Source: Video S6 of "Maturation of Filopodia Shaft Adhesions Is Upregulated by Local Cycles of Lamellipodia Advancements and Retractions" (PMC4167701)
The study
The authors film rat embryonic fibroblasts (REF52) stably expressing β3-integrin-EGFP as they spread on fibronectin-coated glass or polyacrylamide gels, and follow integrin adhesions associated with filopodia together with the movement of the nearby lamellipodium.

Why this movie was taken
It is part of the experiments on substrate stiffness. The cell is spreading on a soft (7.4 kPa) polyacrylamide gel covalently coated with fibronectin; no drug treatment is stated for this movie. Green is β3-integrin-EGFP (integrin clusters mark adhesions to the substrate); red is the lipid membrane dye DiI; overlap looks yellow. Single panel, confocal fluorescence, live at 37°C. The white rectangle marks the cell-edge region with the filopodia adhesion that the authors analysed. Frames were taken 30 s apart, from about 121 to 136 min after plating; the printed clock runs from 0 to 870 s in the usable frames. Some frames in the file are repeats. Scale bar 10 µm.

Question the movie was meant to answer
On a soft substrate, how do the cell edge and the β3-integrin signal in the marked region behave over time?

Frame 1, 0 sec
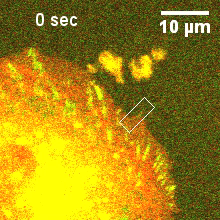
This fibroblast, about two hours after plating, is already well spread and gripping the soft gel through many small β3-integrin adhesions behind its margin. They appear as streaks up to about 3 µm long, many pointing roughly toward the edge, as expected if actomyosin pulls them inward. A thin, DiI-labelled membrane rim lies beyond many of them, consistent with a lamellipodium or lamella. The thick cell body saturates both signals, so adhesions beneath it cannot be read.

Spreading normally depends on actin polymerization pushing the membrane out while retrograde flow and myosin pull back. Integrins bound to fibronectin and linked to actin through proteins such as talin resist that flow, so adhesion helps convert polymerization into advance. Filopodia can place integrins ahead of the lamellipodium, offering it possible anchor points. A 7.4 kPa gel yields more than glass, which could alter how tension builds and whether adhesions grow or the edge holds its ground.

The marked region tests this locally: its inner part holds the membrane margin and its outer part is mostly bare gel. β3-integrin there is weak, with no streak as distinct as those in neighbouring regions, and no filopodium is clearly resolved. One frame cannot show whether this edge is advancing, stalled or retracting.

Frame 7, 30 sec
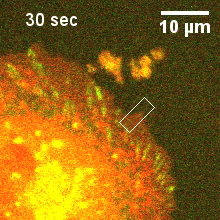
The fibroblast keeps its grip essentially unchanged over these 30 s: the peripheral β3-integrin streaks stay in place with the same orientation, including the pair flanking the marked region. Integrin clusters that hold position while actin flows past are probably still bound to fibronectin, although the gel beneath could be deforming unseen.

Both labels dim across the cell, the detached fragments and even the empty gel, so the drop mostly reflects an imaging change rather than adhesion disassembly. With less saturation, compact spots carrying both integrin-EGFP and DiI stand out in the thick cell body. These are plausibly endosomes or other membrane compartments, where integrins are known to be recycled, and not adhesions.

At the upper margin, membrane now bulges about 1 µm beyond an edge adhesion, a possible local protrusion. In the marked region the membrane forms a blunt corner pointing toward the bare gel, with weak β3-integrin near its tip. Such a corner could be the base of a short filopodium or membrane held out at an anchor while the margin beside it is hollowed. It may lie up to 1 µm farther out than at 0 s, but the brightness change makes that uncertain, and no distinct integrin streak has formed there.

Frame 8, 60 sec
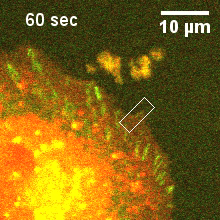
The fibroblast's upper edge is now remodelling locally: between two groups of adhesions the membrane draws back by roughly 2-3 µm, while farther along, past the outermost adhesion, it moves out by about 1 µm. The β3-integrin streaks at the ends of the withdrawn stretch stay in place, so the margin now sags between them. Probably they still hold fibronectin, while the unanchored lamellipodium between them lost ground as retrograde flow or contraction outpaced polymerization. A thin ruffle leaving the confocal plane could look similar. The bulge noted at 30 s did not keep growing; its far side has pulled back.

Peripheral streaks stand out more clearly, but DiI around them has dimmed, as have the detached fragments, so this does not show integrin recruitment.

In the marked region the membrane keeps its pointed corner and the edge holds roughly steady. A faint β3-integrin-EGFP streak lies at the corner's tip, in the same place as the weak signal at 30 s, so it is probably a real small cluster although still much weaker than its neighbours. An integrin cluster at the apex of a tapered projection is what an early filopodial adhesion would look like, but no separate shaft is resolved.

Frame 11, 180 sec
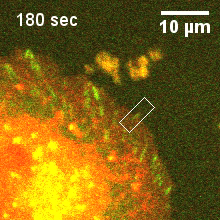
The fibroblast is building up the β3-integrin adhesion in the marked region. The faint, nearly radial signal seen at the corner's tip through 120 s is by 180 s a distinct streak about 1.5-2 µm long, right at the membrane margin. It holds its place once the drift shared by cell and detached fragments is allowed for. Probably integrins are clustering on fibronectin along an actin bundle, but no shaft is resolved, so its filopodial origin remains inferred.

Meanwhile the hollow margin between this site and the adhesion pair above fills outward by about 1-1.5 µm, while the edge at the streak itself moves only about 0.5 µm. The pointed corner thus merges into a smooth, convex margin with the streak at its rim. A lamellipodium that catches up with an anchored point would do this.

At the upper edge, membrane refills the sag by 90 s, advancing about 2 µm, then withdraws again by 180 s while the flanking adhesions persist, so polymerization there is not being stabilised by new adhesion. The streaks below the marked region have weakened by roughly a third while the upper pair has not, which points to adhesion turnover more than to a focus change.

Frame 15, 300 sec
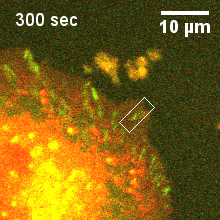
The fibroblast now pushes a broad lamellipodial lobe outward around and beyond the β3-integrin adhesion in the marked region. The adhesion is as strong at 210 s as at 180 s, with the edge still at its rim. By 240 s membrane is emerging around it, and by 270 s the lobe reaches about 2-3 µm further out, where it roughly remains at 300 s. The cluster stays in place apart from the drift it shares with the detached fragments, so it now lies behind the leading edge. The adhesion preceded the advance.

Probably the bound integrins resist retrograde flow, so polymerization there yields net protrusion; in other spreading cells, actin flow slows locally within seconds of a new adhesion forming (PMC2535565). The order fits this but does not prove cause, since a spontaneous protrusion could happen to cross the site. The influence may also run the other way: the β3-integrin signal grows by roughly half as the lobe covers it. In myosin-X-expressing U2OS cells, paxillin clusters in filopodia likewise give rise to focal adhesions when a lamellipodium advances (PMC6345628).

The margin on both sides of the lobe withdraws by roughly 1 µm, which argues against whole-cell spreading. The upper sag flattens, its deepest part filling slightly while the stretch near the outermost adhesion withdraws about 1 µm.

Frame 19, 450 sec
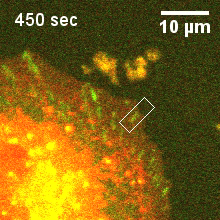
The fibroblast gives back about half of its marked lobe, but the integrin adhesion underneath stays and strengthens. The lower side of the lobe has withdrawn by 360 s, while straight ahead of the adhesion the edge still stands at its farthest. It then drops by about 1.2 µm by 390 s and holds there to 450 s, roughly 1 µm outside the β3-integrin streak's outer end. The edge thus stops short of its starting line, and the part of the lobe nearer the upper pair barely retracts. The streak is about 40% stronger at 360-420 s than at 300 s and moves little beyond the drift. Its integrins therefore probably remain bound to fibronectin while retrograde flow or contraction outpaces polymerization in the unanchored membrane ahead. The adhesion may also gain integrins through its contact with the lamellipodium or the load on it. It weakens by about a third at 450 s, but one noisy frame cannot establish disassembly.

Meanwhile, membrane fills the notch between this site and the adhesion pair by about 1-2 µm, straightening the margin. At 450 s a second, compact β3-integrin spot shows in this newly gained membrane. It may be a new adhesion, though a single frame cannot settle that. Local gain therefore accompanies local loss, without clear whole-cell spreading.

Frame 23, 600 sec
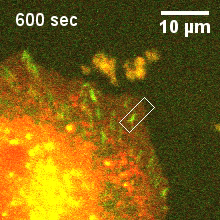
The fibroblast keeps its marked adhesion and advances past it again. β3-integrin there recovers by 480 s and forms a compact, distinct streak about 1.5-2 µm long through 600 s, slightly stronger at 570-600 s than before its dip. The weak signal at 450 s was therefore noise or temporary, not disassembly. The bright neighbouring pair does not strengthen, so integrins have probably clustered more densely at this site. Beyond the shared drift, the streak has crept inward by about 0.3 µm since 300 s while the pair has not, so it may slide slowly or grow at its inner end.

The membrane beside it moves out about 1.5 µm from 480 to 600 s and reaches about 3 µm past the streak's outer end, as far as the first lobe did. Polymerization can thus renew around a lasting anchor. The second small integrin spot, between this site and the pair, persists and lies behind the advancing edge.

Elsewhere the edge gives ground: it withdraws about 1-1.5 µm beside the outermost upper adhesion by 540 s, and roughly 1 µm several micrometres below the marked site. Farther inside, near the thick cell body, a faint integrin patch sharpens into a streak without moving. Adhesions can thus persist and strengthen on this soft gel while the lamellipodium fluctuates.

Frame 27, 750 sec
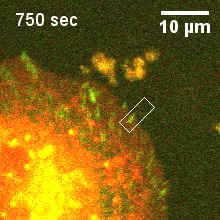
The fibroblast again loses the membrane ahead of its marked adhesion, but keeps the adhesion. The lobe collapses abruptly: between 600 and 630 s the edge falls back about 2 µm, a rate of at least 4 µm/min, and by 750 s it loses only a few tenths of a micrometre more, stopping within about 1 µm of the outer end of the β3-integrin streak. The flank nearer the upper pair also gives back 2-3 µm, and the small neighbouring streak, which has strengthened through 660 s, likewise ends up right at the margin. So fast a loss suggests unanchored lamellipodium detaching and folding or being pulled back rather than merely ceasing to polymerize, although a ruffle lifting out of the confocal plane would look alike.

The marked streak moves little beyond the drift of the detached fragments and keeps most of its integrin signal through 750 s, so its integrins probably stay bound to fibronectin. That retraction halts near both streaks is expected if adhesions limit further withdrawal, though this does not prove cause. Meanwhile, membrane next to the upper adhesion pair advances about 1-1.5 µm. The stronger adhesion at 600 s thus did not secure the renewed lobe.

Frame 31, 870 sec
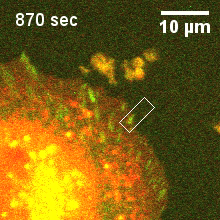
The fibroblast now keeps its marked adhesion at the cell margin but does not push a new lobe past it. β3-integrin there stays strong from 780 to 870 s with little movement, and the membrane holds within about 0.3 µm of one level just beyond its outer end. By 870 s the margin immediately below slips back about 1 µm, leaving the streak at a corner of the edge. This fits bound integrins setting a local limit on retraction, though protrusion and inward flow might simply be balanced there.

Elsewhere the edge loses about 1 µm beside the upper adhesion pair, undoing the recent advance, and withdraws almost as much beside the outermost upper adhesion, exposing still more of its projecting tip. Both adhesions persist.

Over the whole movie, membrane twice advances past the marked adhesion and falls back to its starting line. A durable integrin cluster is therefore not enough for sustained spreading at its own site. The stretch between it and the upper pair, where a second streak formed, does keep about 2.5-3.5 µm, while the upper margin ends roughly 3 µm behind and the streaks below have faded by more than half. The soft gel need not be the reason for the cycling: in this study's movie of a cell on glass, the lamellipodium also fluctuates around a lasting filopodia adhesion.

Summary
The fibroblast advances when actin polymerization outpaces retrograde flow and contraction. Integrins bound to fibronectin can resist that inward pull and support protrusion. In this cell, the main β3-integrin adhesions last longer than the membrane advances around them.

In the marked region, a faint integrin signal sits at the tip of a pointed membrane corner from 30-60 s and becomes a distinct streak by 180 s, as the margin beside it fills in. A lamellipodial lobe emerges around it at 240 s and reaches 2-3 µm farther out by 270-300 s. The streak roughly doubles in strength between 180 and 360 s, as the lobe covers it. About half of the advance is lost by 390 s. From 480 to 600 s the edge moves out again, as far as before, then collapses by about 2 µm within 30 s. At 870 s it rests near the outer end of the surviving streak.

The margin elsewhere behaves differently by place: the stretch between the marked site and the upper adhesion pair keeps about 2.5-3.5 µm, the upper margin ends roughly 3 µm behind, and streaks below the site fade by more than half. Probably the adhesions locally limit retraction but cannot stabilise each advance. Actin and force were not imaged.

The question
On this soft gel, the marked β3-integrin cluster forms, strengthens and persists while the edge advances and retracts twice, ending without net gain at that site. The integrin signal climbs until about 360 s and then stays near a plateau, with one clear dip at 450 s; it is still present at 870 s.

The movie answers the descriptive question clearly for this one site: 30-180 s shows the adhesion emerging, 240-300 s the first advance, 390 s its partial loss, and 480-630 s a second advance of similar reach and its abrupt loss. It only partly addresses mechanism. The adhesion precedes the first lobe and grows after it, so either could promote the other. In other cells, adhesion clusters in filopodia give rise to focal adhesions once a lamellipodium advances (PMC6345628). No filopodial shaft is resolved, so filopodial origin rests on the pointed corner and the authors' marking. Cycling around a lasting filopodia adhesion also occurs in this study's glass movie, so a stiffness effect requires matched, quantified cells.

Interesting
1. The outermost upper adhesion keeps its grip as membrane withdraws beside it, so its tip projects from the margin by about 540 s and more so at 870 s. Retraction might thus leave filopodium-like projections. The geometry is fairly clear, its origin less so; imaging F-actin with fascin or myosin-X would separate outgrowth from retraction.

2. A small second β3-integrin streak appears abruptly at 450 s in newly gained membrane between the marked site and the upper pair, and persists to 870 s. The retraction after 600 s stops at this streak, and much of the gain survives, so successive adhesions may secure ground stepwise. Confidence is high for the streak, low for cause; faster TIRF imaging and local integrin inhibition could test it.

3. Beyond the shared drift, the marked streak creeps inward by about 0.8 µm from 30 to 870 s and the second streak by about 0.6 µm from 450 s, while the brightest streak of the upper pair stays within about 0.1 µm. The young adhesions could slide, grow at their inner ends, or move with gel pulled by the cell. Confidence is moderate for the shift, low for its origin; fiducial beads in the gel and traction microscopy would distinguish these.

